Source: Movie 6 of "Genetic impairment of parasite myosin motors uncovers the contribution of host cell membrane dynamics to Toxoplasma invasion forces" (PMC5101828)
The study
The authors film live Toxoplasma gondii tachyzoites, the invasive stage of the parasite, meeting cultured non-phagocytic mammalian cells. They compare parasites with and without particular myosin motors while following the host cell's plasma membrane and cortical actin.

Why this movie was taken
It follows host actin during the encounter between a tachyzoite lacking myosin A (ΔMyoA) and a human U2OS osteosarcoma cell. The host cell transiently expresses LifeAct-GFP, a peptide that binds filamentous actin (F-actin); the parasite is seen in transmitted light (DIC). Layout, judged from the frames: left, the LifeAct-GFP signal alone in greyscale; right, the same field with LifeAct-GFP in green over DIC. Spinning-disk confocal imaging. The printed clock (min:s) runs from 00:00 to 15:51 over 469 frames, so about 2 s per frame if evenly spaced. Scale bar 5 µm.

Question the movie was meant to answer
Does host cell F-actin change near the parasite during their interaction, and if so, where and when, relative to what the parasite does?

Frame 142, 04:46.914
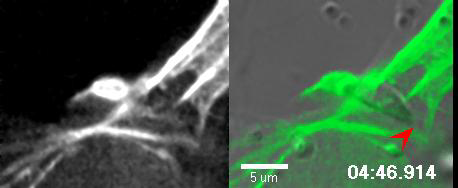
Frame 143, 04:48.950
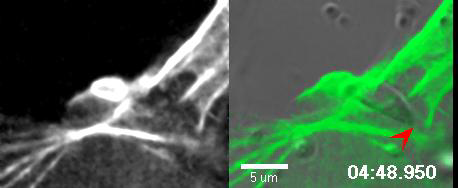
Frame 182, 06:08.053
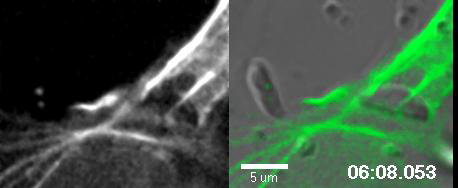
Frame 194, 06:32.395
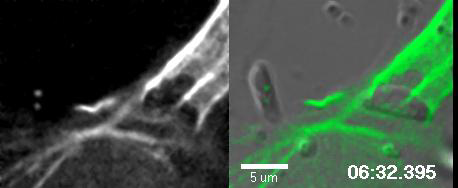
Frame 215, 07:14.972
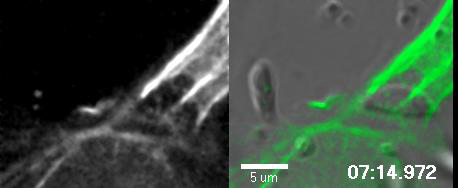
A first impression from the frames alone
A persistent gap opens in the marginal stress fibre at the entry site. Seen: up to about 04:30 a bright fibre runs along the margin past the neck to the arc fibre. By 04:47 it is interrupted by a dim stretch of roughly 2 µm. The segment beyond the gap fades by 05:51, and the near segment then keeps a bright blunt end at the same place to the end of the movie. When the arc fibres are sharply refocused (08:20, 09:51) only a weak band bridges the gap, so global focus alone is a poor explanation. The end shows no obvious recoil. Inference: the parasite's passage displaced, severed or remodelled the bundle, and release of this barrier could even have permitted the fast advance. My notes treated the fibres as simply persisting and missed this.

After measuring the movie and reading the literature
Apparent actin gap: two fibres, changing focus
In this one cell, the seeming break in the edge actin cable where the parasite entered is best read as the end of a second cable that was there beforehand, seen after entry-site actin dispersed and the focus moved off the outer cable, which is visible again, fainter but connected, at the end.

First, what cannot be settled: this is one entry in one cell, without a z-stack, and no late frame matches an early one exactly in focus.

A Toxoplasma tachyzoite lacking myosin A is wrapped by actin-rich ruffles and slips into a U2OS cell across an edge lined with thick actin fibres. The first reader saw the edge fibre interrupted at the crossing from about 04:47 and proposed that the parasite displaced or cut it, perhaps freeing its way in.

The dim stretch is real in the image. Along the brightest path to the arc, the weakest point falls from 0.95 of the fibre's brightness at frame 134 to 0.39 at frame 174, and stays 0.35-0.50 on refocusing at frames 217-292. The fall is gradual; 04:47 is itself a momentary dip.

It need not be a broken fibre. Two fibres run side by side from frame 1. The inner one already ends short of the arc, with a weak stretch of 0.42-0.61 beyond it in frames 1-20. The outer one lies lower and runs unbroken in frames 5-8. During entry, actin at the neck joins the two visually; the authors report that entry actin later disassembles, while the outer fibre loses its separate peak. With focus lowered at frames 456-461, the outer fibre returns at the same spacing and its link to the arc reads 132-190, against 130-184 in frames 5-7. So the gap does not last to the end, and the inner end never retracts.

Some results go the other way. With the inner fibre in focus, the link reads 236-250 at frames 9-13 but 112-153 at frames 217-219. Upstream, the outer fibre is several-fold fainter late than early. Saturated neck actin hides the inner end at about frames 85-140, so its identity across entry is inferred. A partial, perhaps temporary loss of actin therefore remains possible (0.20), though bleaching and focus could also give it; a cut with later repair is not excluded but unlikely.

Release of a barrier seems to have the wrong order: the authors' hand-placed arrowhead moves by frames 130-142, before most of the loss at frames 147-174.

Of four other movies, one is comparable. In Movie 9 the fibres blur and then reappear continuous beside the vacuole (0 of 1 broken). Fig. 2h shows both fibres at time zero. Local loosening of host actin at entry is already stated in print. I would set this finding aside as a focus and overlap effect (0.72).

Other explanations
1. Real but partial actin loss at the outer fibre or link, without a cut: 0.20 as the main cause. For: link fall f9-13 to f217-219; outer fibre 203-242 early to 38-92 late at s 5-8 um while the inner stays bright. Against: planes not matched, bleaching, saturation; the late fading is upstream along the fibre, whereas the link at the entry site is back to its early value.

2. Fibre severed by the parasite: 0.04. For: weak link f217-292. Against: inner end present at frame 1; no retraction; continuous path at f456-461. A cut followed by repair cannot be excluded.

3. Displacement around or under the vacuole as sole cause: 0.04. For: branches either side of the vacuole in Movie 9. Against: here the vacuole lies behind the inner end. Needs z-stacks.

4. The gap lets the parasite advance (a claim about consequence, below 0.05). Against: the authors' arrowhead moves at f130-142 while the path is still 0.93-0.95 at f130-138; most loss is f147-174. Arrowheads are hand-placed and the neck is saturated, so order is approximate.

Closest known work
PMC5101828 (opened): same event; reports disassembly of entry F-actin, which explains part of the fading; silent on stress-fibre continuity in the passages read.

PMC4316648 (opened, passages): nearest. States that the host cortical actin meshwork is locally disassembled to make space for the tachyzoite, with toxofilin implicated, and links junction capping to stress-fibre-rich fibroblasts. Same: local actin loosening at entry. Differs: cortical meshwork, not one bundle. What is left as new: at most a possible fading of one marginal fibre in one cell.

PMC3749209 (abstract opening only): spontaneous local thinning and elongation of stress fibres, no parasite in the part seen.

PMC3669402 (abstract opening only): siRNA screen for host actin regulators of Toxoplasma entry.

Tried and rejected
- Duplicated frames: none; large jumps (f4, 8, 14, 36, 142, 182-184, 215-216, 246, 289-291) are focus or brightness steps.
- Gap/arc ratio as a focus-free measure: rejected; saturated to about f165, and the late inner end enters its window.
- Automatic inner end at f464-465 (7.9-8.0 um): rejected against the image, where the end has not moved.
- Outer-path tracing at f217-294, f454-455 and f465-469: it jumps to the inner fibre, so upstream values there are not the outer fibre's.
- At f456-463 the outer path merges with the inner fibre at s 9-9.5 um (inside-flank excess -8 to 3), so continuity there rests on both fibres meeting.
- First script failed on an import, redone as a check.

